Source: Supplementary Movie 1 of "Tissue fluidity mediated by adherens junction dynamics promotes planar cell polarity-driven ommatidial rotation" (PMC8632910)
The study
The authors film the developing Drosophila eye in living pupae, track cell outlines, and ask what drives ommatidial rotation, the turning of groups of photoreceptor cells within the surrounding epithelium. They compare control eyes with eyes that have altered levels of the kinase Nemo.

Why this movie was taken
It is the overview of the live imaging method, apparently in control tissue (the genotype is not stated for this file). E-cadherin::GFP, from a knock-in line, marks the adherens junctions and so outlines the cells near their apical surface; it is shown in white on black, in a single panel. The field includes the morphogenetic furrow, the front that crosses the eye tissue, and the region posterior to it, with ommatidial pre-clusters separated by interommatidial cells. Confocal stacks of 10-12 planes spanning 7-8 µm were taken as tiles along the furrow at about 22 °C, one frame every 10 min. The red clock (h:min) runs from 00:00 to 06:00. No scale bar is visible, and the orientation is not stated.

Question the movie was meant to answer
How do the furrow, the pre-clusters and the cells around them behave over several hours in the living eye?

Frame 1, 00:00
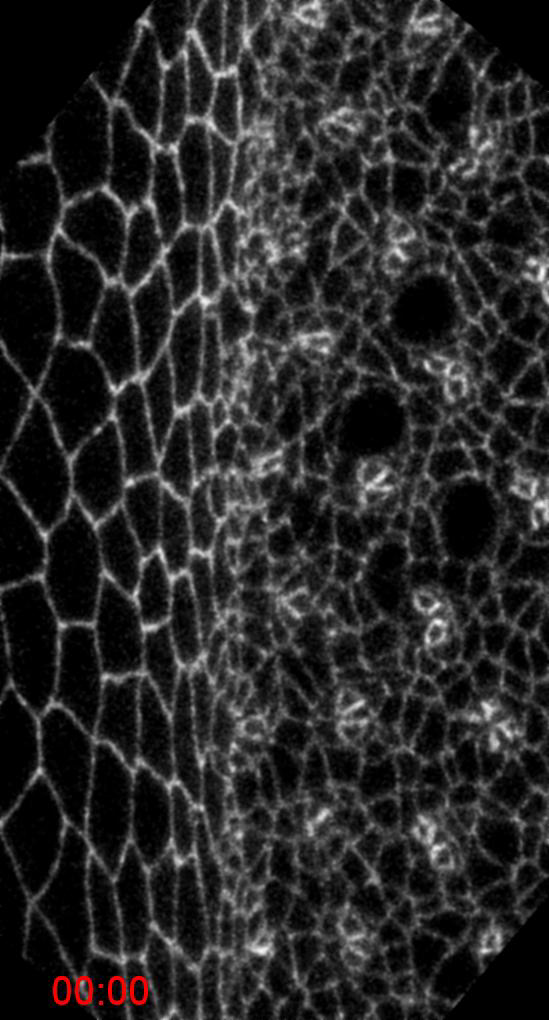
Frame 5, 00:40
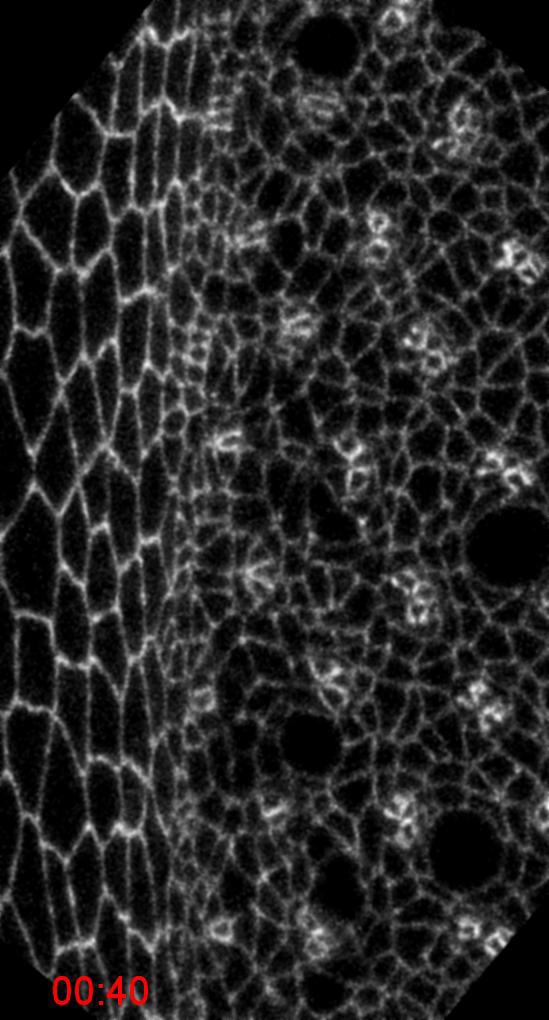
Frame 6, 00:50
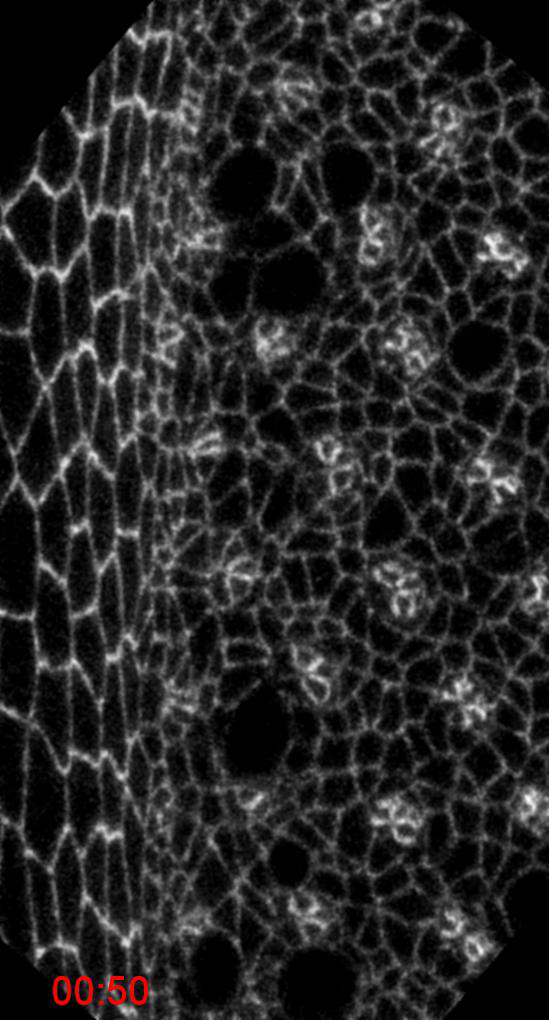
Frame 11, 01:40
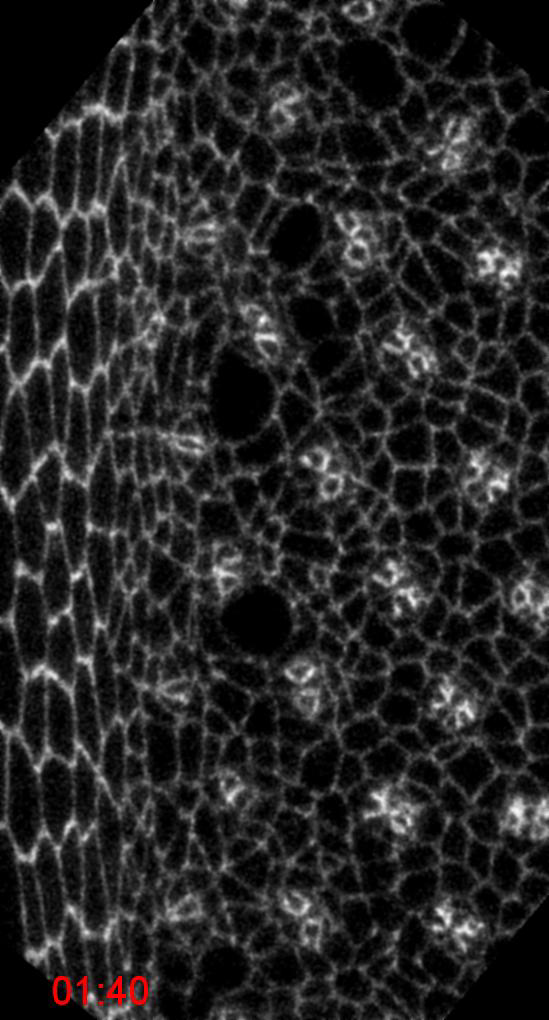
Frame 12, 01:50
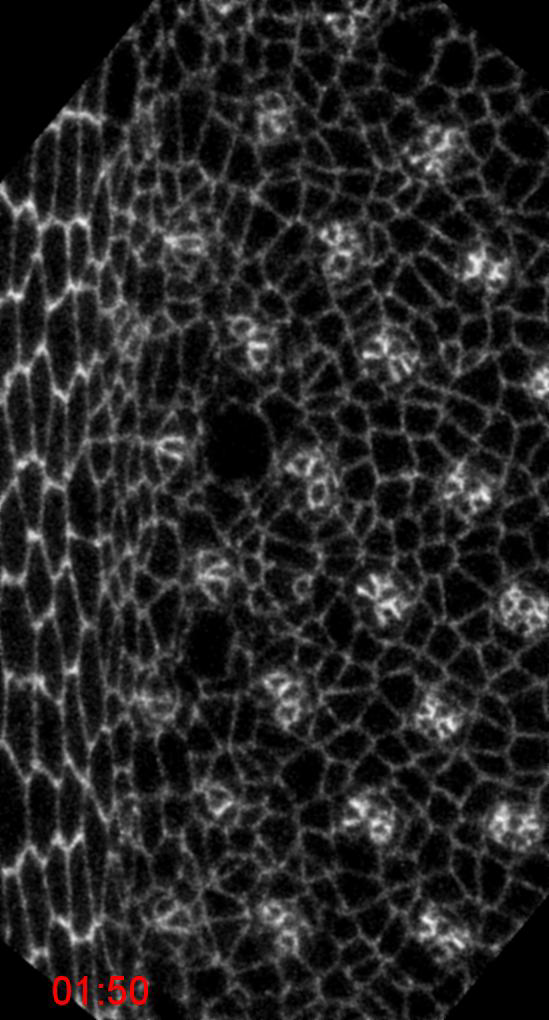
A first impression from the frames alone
One cluster stays small and lags its column-mates for six hours yet keeps its lattice position. Seen: this cluster begins as one bright oblique bar (00:00-00:50). It opens into one clear small ring around 02:50-03:20 and stays a compact one- or two-ring body to 06:00. A column-mate next to it along the furrow forms paired rings and then a larger multi-lobed cluster. Rounded cells crowd around it at 02:30-02:50. Its lattice spacing nevertheless stays regular. Inference: cluster position may be set independently of how fast a cluster opens or recruits cells. Crowding by mitotic cells could delay assembly, or this cluster may lack a cell or lie deeper.

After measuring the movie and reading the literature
One fly-eye cluster looks half-built and stays small
In one live fly eye, 1 of 16 tracked clusters of future light-sensing cells starts with one bright cell contact instead of two and stays compact for six hours, yet sits at its normal place in the grid.

The decisive test cannot be run: there is no z-stack or cell marker, so cell number is unknown. What follows concerns shape in 1 of 16 tracked clusters of one eye.

A fly-eye unit begins as a five-cell pre-cluster: R8, then R2/R5, then R3/R4. Here a normal young cluster shows two bright E-cadherin bars, seen in 5 of 5 clusters at that stage, before forming more rings or lobes. The flagged cluster shows one bar in frames 1-6 and one ring by about 01:00. A small second ring appears near 03:00, but the body stays compact.

Its long axis over frames 13-37 is the shortest of 16 at three thresholds: 54, 47 and 40 px, with the next at 62, 58 and 45. Its late bright area is 1368 px, against 2128 in its mate and 1687-1975 in three younger clusters. Not every measure agrees. The younger, dimmer cluster C1_c has less total signal at the end (102.6 against 112.3), less bright junction at 3-5 h, and is almost as short at the highest threshold.

"Lags" is therefore not the best word: the shape differs from the first frame, and C1_a and C1_b, which began later with two bars, overtake it. I favour an incomplete pre-cluster lacking part of one half (about 0.65). That is inference; the bars were assigned to R8/R2 and R8/R5 from Supplementary Fig. 1c. The missing step and its cause are untested.

Focus loss is unlikely, since brightness matches its mate (216 and 215), but a fixed tilt remains possible. Crowding by rounded cells near 02:40-02:50 comes after the single bar; three other clusters with 29-37 sightings of large dark neighbours, against 36, form two rings or more. Crowding before the movie is untested.

Lattice spacing is ordinary, 206-214 px from its mate against 205-262 px elsewhere. That position does not depend on recruitment fits, but one cluster does not test it, and genetics already shows it: R8 spacing is normal without the EGF receptor, and pnt p2p3 clones keep only R8. More than 99%, not all, of ommatidia are complete in one control set.

The source passages, Figs 1-4 and Supplementary Fig. 1 do not point out this cluster. Movies 2-4 are selected crops, so frequency is unknown. What is new is one filmed example.

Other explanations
1. Delay with normal composition (about 0.15). For: integrated signal rises 53.8 to 112.3, skeleton 31 to 94 then 72; C1_c is also slow. Against: 5 of 5 young clusters show two bars, not one; the long axis does not grow; C1_a and C1_b clearly overtake it, C1_c in area and, in the last hour, in skeleton length.

2. Tilt, depth or projection hiding one half (about 0.15). For: single projection; C1_c shows how a dim cluster shortens at a high threshold. Against: brightness equals its mate, surrounding outlines are sharp, and the shape lasts six hours. Needs the z-stack.

3. Crowding by dividing cells (about 0.05). Rounded cells surround it at 02:40-02:50, but the single bar comes first. Sightings of large dark profiles within 85 px: target 36, C1_b 37, C3_b 31, C4_c 29; the last three assemble two rings or more. This counts profiles, not verified mitoses; the target's count is second highest of 16, and crowding before frame 1 is untested.

4. Tracking or identity error: unlikely; frame-by-frame views follow one object.

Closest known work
Nearest: PMC10117938 (opened, passages; review): R8 specification and spacing completely normal when the EGF receptor is removed, citing Kumar 1998 and Yang & Baker 2001. Same: position separable from later recruitment. Differs: genetic removal, not one spontaneous cluster live.

PMC7728396 (opened, passages): pnt p2p3 clones keep only R8. In egfr/rl controls more than 99% of ommatidia had all R1-R7; about 12% lost photoreceptors in egfr/rl; pntp3/pntp2. Same: ommatidia short of cells. Differs: fixed tissue, genetic loss.

PMC8863370 (opened, passages): ex vivo E-cadherin imaging; arcs, immature rosettes of 6-9 cells, then five-cell rosettes; columns templated by cell flow. Same: live assembly. Differs: no half-built wild-type cluster in passages read.

PMC1866179 (opened, passages): some modifier lines have missing photoreceptors; genetic.

PMC6731590 (search abstract only): asynchronous rotation in integrin mutants.

Left as new: one live sequence of a probably incomplete pre-cluster in apparently control tissue, followed for six hours.

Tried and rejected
Total E-cadherin and high-threshold length do not separate the target well from C1_c, so bar number and ring layout carry the claim. The first dark-cell detector was too permissive and was replaced. Late C2_b and C3_z were set aside for area because they fade at the tissue edge. Automatic bar counting, cell counting and rotation angle were not done; the bar count is by eye and not blind.

